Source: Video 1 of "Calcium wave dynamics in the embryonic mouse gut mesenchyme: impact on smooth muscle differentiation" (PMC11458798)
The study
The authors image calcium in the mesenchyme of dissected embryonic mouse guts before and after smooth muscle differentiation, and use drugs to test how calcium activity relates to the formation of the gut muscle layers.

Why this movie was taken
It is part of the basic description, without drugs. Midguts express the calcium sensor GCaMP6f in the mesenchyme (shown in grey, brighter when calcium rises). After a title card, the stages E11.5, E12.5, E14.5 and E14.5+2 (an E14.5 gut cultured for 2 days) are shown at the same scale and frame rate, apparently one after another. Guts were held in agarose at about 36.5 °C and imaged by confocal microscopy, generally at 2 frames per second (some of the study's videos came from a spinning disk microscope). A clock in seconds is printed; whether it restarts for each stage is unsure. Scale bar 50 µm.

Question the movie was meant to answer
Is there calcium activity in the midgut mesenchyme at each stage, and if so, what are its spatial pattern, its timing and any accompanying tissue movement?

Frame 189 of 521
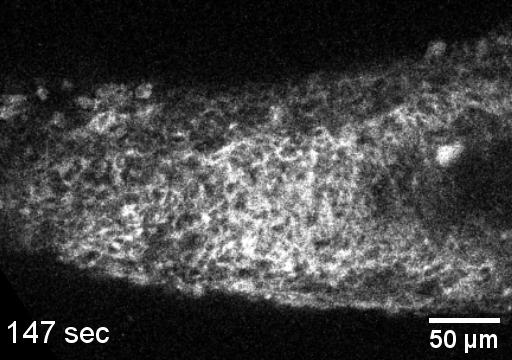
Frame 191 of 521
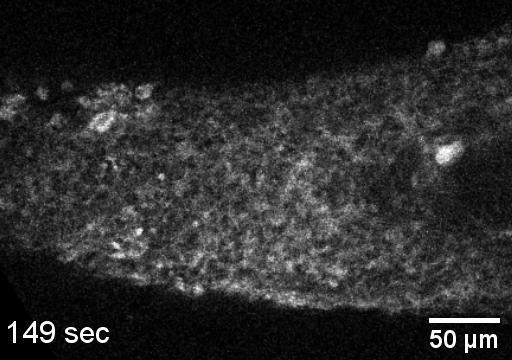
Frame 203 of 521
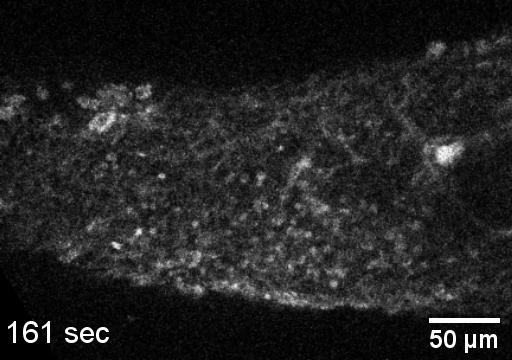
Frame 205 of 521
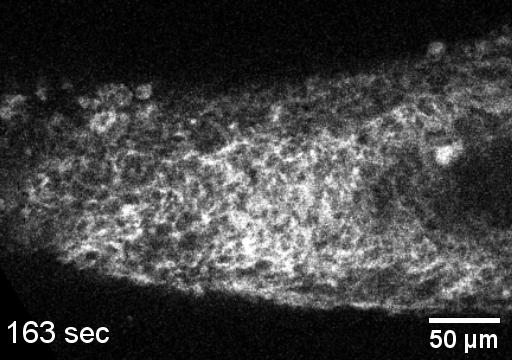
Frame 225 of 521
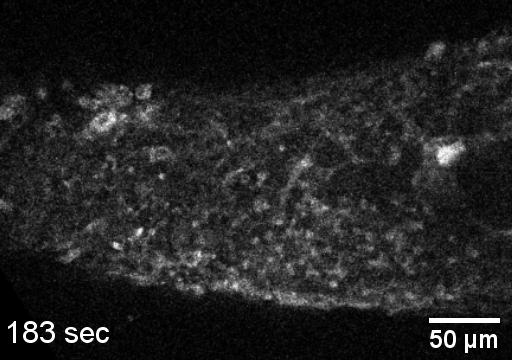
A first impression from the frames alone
Spread along the gut is fastest before muscle forms, slowest at E14.5, then faster again. The E12.5 mesh lights over about 350 µm within about a second, with no visible contraction. E14.5 rings creep at about 10-20 µm/s and often die. E14.5+2 rings run at about 60-100 µm/s. Maturation alone would predict a steady increase. A possible cause is that an isotropic coupled mesh is rebuilt into circumferential cells, so coupling along the axis is lost before it is regained. Other possibilities are near-synchronous triggering at E12.5, or differences between individual guts.

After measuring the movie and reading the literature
Gut calcium wave speed falls, then rises
In this movie the first calcium waves of the embryonic mouse midgut cross the view almost at once, waves two days later creep, and waves after two more days in culture are faster again; the source paper already plots this, although one of its other movies shows slow waves at the earliest stage.

Limits first. The cause of the speed change is untested, since no movie or figure measures electrical coupling across stages. And one E12.5 gut contradicts the rule: in Video 5, opened on re-check, two untreated waves move at 21 and 41 µm/s, as slow as E14.5.

In this movie the pattern is clear. At E12.5, 5 of 5 rises cross the 360 µm field within about a frame, so the speed is at least 300-350 µm/s and is not resolved further. At E14.5, 4 of 5 usable segments run at 12-19 µm/s and one at 36, and several stop in view. At E14.5+2, 9 of 11 waves fit well, at 72-142 µm/s. E11.5 shows no wave.

Across the five E12.5 guts, three are at about 230 µm/s or more (this movie, Videos 3 and 4), Video 6 is intermediate at 135-209, overlapping E14.5+2, and Video 5 is slow. The colon also quickens from E14.5 to E14.5+2, 4-7 to 12-19 µm/s. So the claim is about averages, not every gut.

'Before muscle forms' is wrong: circular muscle appears in the midgut at E12.5, and waves are absent before it.

The finding is in the source paper. Fig. 3e plots about 360, 50 and 100 µm/s with tests, and the Discussion calls it a U shape and suggests changes in gap-junction connectivity or calcium threshold. A chicken study reports the falling limb. The only thing left over is that the slow Video 5 gut and the Video 6 waves lie below the E12.5 range plotted in Fig. 3e; region, preparation or imaging may explain it.

On cause, blocking CaV1.2 or gap junctions ends E12.5 waves, which makes coupling or excitability plausible. But waves early in enoxolone, 11-29 µm/s, are not clearly slower than the two before it. The first reader's remodelling idea fits part of the data: texture is unoriented at E12.5 here and circumferential at E14.5. It fails to predict the rest. E14.5+2 is still circumferential yet faster, Video 3 at E12.5 is already somewhat circumferential yet fast, and Video 6 is nearly isotropic but slower. ML-7 also slows E12.5 waves, to 24 µm/s in the paper.

The observation holds in this movie and is already published; the exception at E12.5 is a caution, not a discovery. Low score.

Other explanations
1. Isotropic mesh rebuilt into circumferential cells (first reader). For: texture coherence in this movie is 0.09 at E12.5 with no circumferential bias, 0.21 (mean image) to 0.56 (maximum projection, inflated by active strips) at E14.5, angle near 90 degrees. Against: E14.5+2 is still circumferential (0.26-0.39) though faster; Video 3 at E12.5 is already circumferential (0.25, 84 degrees) yet about 232-250 µm/s; Video 6, nearly isotropic (0.08-0.14), is slower; ML-7 slows E12.5 waves without a stage change (24 µm/s in the paper; 17 and 59 in Video 6, the latter r -0.75). About 0.2. 
2. Near-synchronous triggering at E12.5. For: 4 of 5 rises in this movie are unresolved. Against: one has a partial gradient; visible fronts spread in Video 6 and Video 5. About 0.1 in general; not excluded for this gut. 
3. Differences between guts, region or microscope. For: at least tenfold range at E12.5, Video 5 being 2 s per frame and visibly a different preparation. Against: separated groups in Fig. 3e. About 0.15 that it makes the whole effect. 
4. Timing artefact. Against: rates match Fig. 3d. About 0.03. 
5. Load of a contracting wall. Against: contraction is stronger at E14.5+2, where waves are faster.

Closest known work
PMC11458798 (opened; source): the same movie, stages, U-shape and coupling or threshold idea; cell orientation not proposed as cause in the passages read. PMC5319669 (opened; chicken): contraction speed falls from 87 (jejunum) and 122 (hindgut) µm/s at E6 to 12 and 26 at E9, E5 too fast to resolve, gap junctions suggested; falling limb only, contraction not calcium. PMC8222382 (opened): isotropic-to-oriented change of neural crest cells after circular muscle appears; no wave speed in passages read. Left as new: nothing about the U-shape; only that E12.5 speed varies more between the supplied movies than Fig. 3e shows (1 of 5 guts at 21-41 µm/s), unexplained.

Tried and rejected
Sub-frame E12.5 speed from first-frame/peak ratios: the x gradient (-0.16 to -0.28 per 300 px in four events) is matched by one along y, inseparable from scan order or mask shape. Low-r fits rejected. First pass on Video 5 mixed waves and ignored its 2 s per frame clock; replaced by a check. The fast wave in Video 5 starts on frame 191, the first frame labelled enoxolone, so a cut cannot be excluded; not counted as untreated. Searches found no closer paper.

